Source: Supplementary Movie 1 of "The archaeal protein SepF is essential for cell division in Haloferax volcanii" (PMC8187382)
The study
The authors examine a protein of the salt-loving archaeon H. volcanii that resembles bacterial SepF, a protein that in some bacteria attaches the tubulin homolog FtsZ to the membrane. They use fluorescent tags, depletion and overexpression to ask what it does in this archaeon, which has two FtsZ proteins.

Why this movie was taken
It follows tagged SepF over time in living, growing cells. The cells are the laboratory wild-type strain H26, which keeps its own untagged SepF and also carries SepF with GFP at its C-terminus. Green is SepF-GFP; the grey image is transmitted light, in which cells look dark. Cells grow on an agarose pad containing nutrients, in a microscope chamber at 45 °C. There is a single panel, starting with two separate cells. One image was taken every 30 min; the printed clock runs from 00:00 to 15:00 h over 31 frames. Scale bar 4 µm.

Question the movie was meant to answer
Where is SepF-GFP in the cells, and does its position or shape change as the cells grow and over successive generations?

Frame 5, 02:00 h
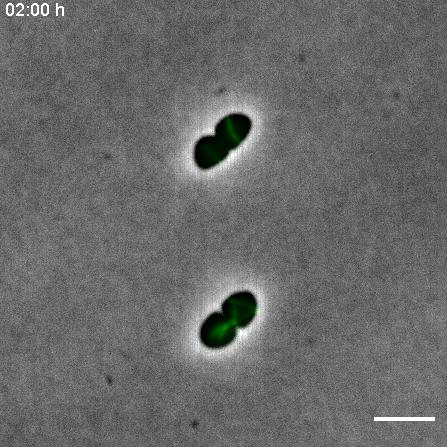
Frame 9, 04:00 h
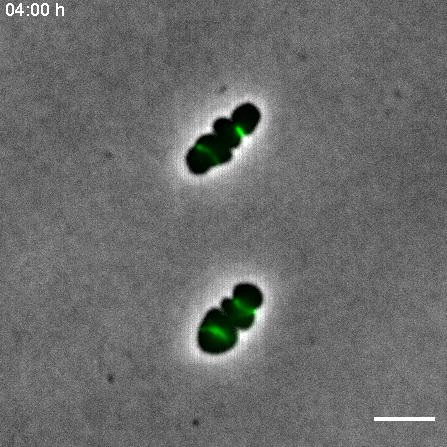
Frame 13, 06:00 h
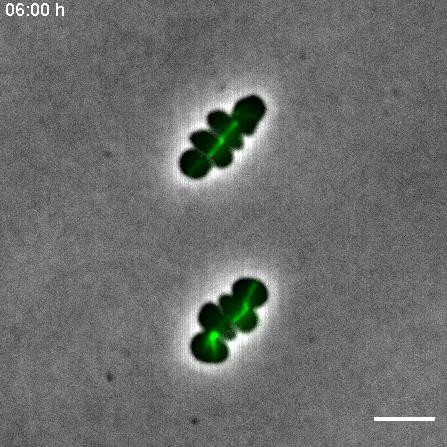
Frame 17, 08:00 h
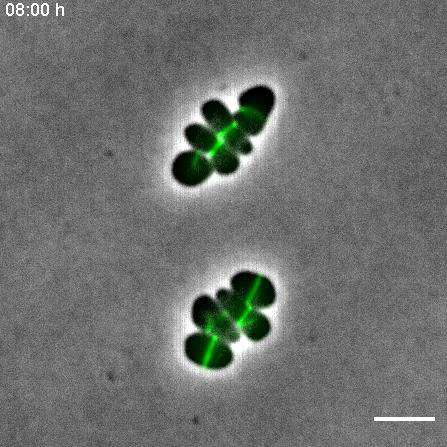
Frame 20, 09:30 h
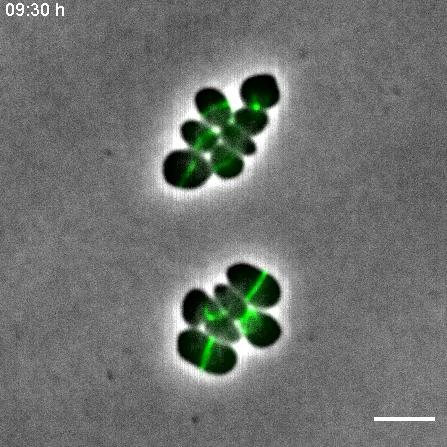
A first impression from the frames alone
The next SepF assembly grows out of the closing neck as a continuous streak, fan or hook, sometimes before the old site has emptied. Seen: at frame 4 a streak already lies in one daughter while the closing spot remains. At frame 13 the spot at a neck fans into the end cell, and by frame 14 it is a full-width band starting at that neck. At frame 24 a thick plate sits on the old neck. At frame 25 a hooked line still touches that place but turns across the cell, and a neighbour's bent line also starts at its old neck. Inference: SepF may be passed on as a connected structure, so the old pole seeds the next plane and successive division cycles overlap. This differs from complete disassembly followed by fresh assembly at mid-cell. Rapid exchange through a soluble pool, or capture at the freshly closed membrane, could look the same at 30 min sampling.

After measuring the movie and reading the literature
New SepF line often starts at old neck
In one movie of a salt-loving archaeon, the first SepF line of the next division touched the freshly pinched neck in 21 of 34 daughter cells and lay away from it in 13, and in one daughter a streak appeared before the neck had emptied and later swung from lengthwise to crosswise.

SepF marks the division plane of Haloferax volcanii. Is the next SepF line built afresh at mid-cell, or does it grow out of the neck that has just closed? The decisive tests, photoconverting the neck spot, imaging FtsZ1 alongside, and 3D imaging, cannot be run on this movie, so transfer of protein is untested.

The named cases are real. In the lower founder a streak lies in one daughter at frame 4 while the neck spot is still bright: 56-64 grey levels, against 10-15 at the same place in the upper colony, whose spot is brighter. At frame 5 the streak runs unbroken to the neck along the cell axis. By frames 9-11 it lies across the cell, where division occurs. That is one neck of 18 for overlap and one daughter of 34 for turning. At frame 13 a neck spot fans into the end cell, and at frame 14 a band starts there. The frame 24-25 hook is also there, though its plate may still be dividing a small cell.

As a general rule the finding fails. I scored 34 daughters of 18 necks in both colonies, by hand and unblinded. New lines came within 0.33 um of the old spot in 21 and not in 13; the opposite pole was touched in 6, and random rotation gives 7.6. Both upper-founder daughters form detached lines at frame 5, and one later daughter does so a frame after its parent had a bright neck plate.

Geometry may explain much of the contact. A plane perpendicular to the last, cutting mid-cell, must touch the new pole, and only 2 of 6 transverse lines touch against 12 of 18 near-axial ones. Lines are only slightly brighter at the neck end. Local GFP is flat from plate to band by one background and rises by another, so it does not show redistribution. What geometry does not explain is the axial streak that turns and the fan. I favour, at about 45%, SepF assembling beside the closing neck in many daughters, probably following FtsZ1. The tag is an extra, not fully functional copy.

The paper reports new rings immediately after closure, often perpendicular, and prints frames 4 and 13 in Fig. 1e without mentioning streaks, overlap or turning; Fig. 10 keeps SepF at the neck. Early SepF at future planes is known in Methanobrevibacter, and direct hand-off of division proteins in bacteria. Key Haloferax FtsZ papers could not be opened. This is a new case of a known kind.

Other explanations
1. Geometry only (about 35%): a mid-cell plane perpendicular to the last passes through the new pole, so its edge-on image touches the neck. For: 2 of 6 transverse lines touch against 12 of 18 near-axial ones; the frame-14 band already spans the cell. Against: neck contact exceeds opposite-pole contact (21 vs 6), though hand-placed circles may clip the far end; the frame 4-8 streak and frame-13 fan are not finished planes.
2. Connected inheritance, the old structure becoming the new one (about 13%). For: unbroken link at frame 5, fan at 13, hook at 25; one of two GFP budgets flat. Against: 13 detached lines; the other budget rises, and lower-founder GFP rises 28k, 41k, 50k at frames 3-5, so synthesis alone could supply the new line.
3. Projection of a tilted or face-on ring seen as streak, T or hook (about 7% as a full account; it may contribute to frames 5-8, the only reorientation seen). No z-stack.
4. Artefact: glare is rejected at frame 4 by the upper colony; the tag is an extra copy and not fully functional, so abnormal persistence of SepF-GFP is not excluded.

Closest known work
Nearest in this organism: PMC8187382 (source, opened): immediate, often perpendicular new rings. Nearest in archaea: PMC8178401 (opened): M. smithii SepF moves to future planes during constriction, before FtsZ; same overlap of cycles, but fixed immunolabelled cells and discrete foci, no streak tied to the neck.
Nearest in kind: PMC7858058 (opened): in B. subtilis noc mutants FtsZ splits from the ring and migrates to the next site (61% vs 8% in wild type); and PMC6386697 (opened): S. pneumoniae nascent FtsZ/FtsA/EzrA rings move out of mature septa, and streaming in mapZ mutants often gives misoriented rings. Both differ in being bacteria, FtsZ, and fast imaging.
PMC7427965 (opened): S. aureus planes always perpendicular to the last; an early divisome can precede septum completion. PMC12203958 (review, opened): Deinococcus septation starts from the centre of the previous septum.
Left as new: live SepF in H. volcanii touching the old neck in 21 of 34 daughters, with one overlap and one axial-to-transverse turn. Two H. volcanii FtsZ papers I recalled could not be found or opened, and may already report the equivalent for FtsZ1.

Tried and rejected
Glare from the neck spot (rejected for frame 4: the upper colony's brighter spot gives no streak). Repeated frames or global rescaling (frame differences never near zero, no jump in totals, few saturated pixels before about frame 17). Automatic segmentation split cells wrongly in the packed centre, so necks and daughters were placed by hand. U6 neck first measured on the wrong frame (25), corrected to 26; beyond 5 px both times. The claim as a general rule: rejected, 13 of 34 do not touch. Flat GFP as evidence of redistribution: withdrawn, because it depends on the background chosen.

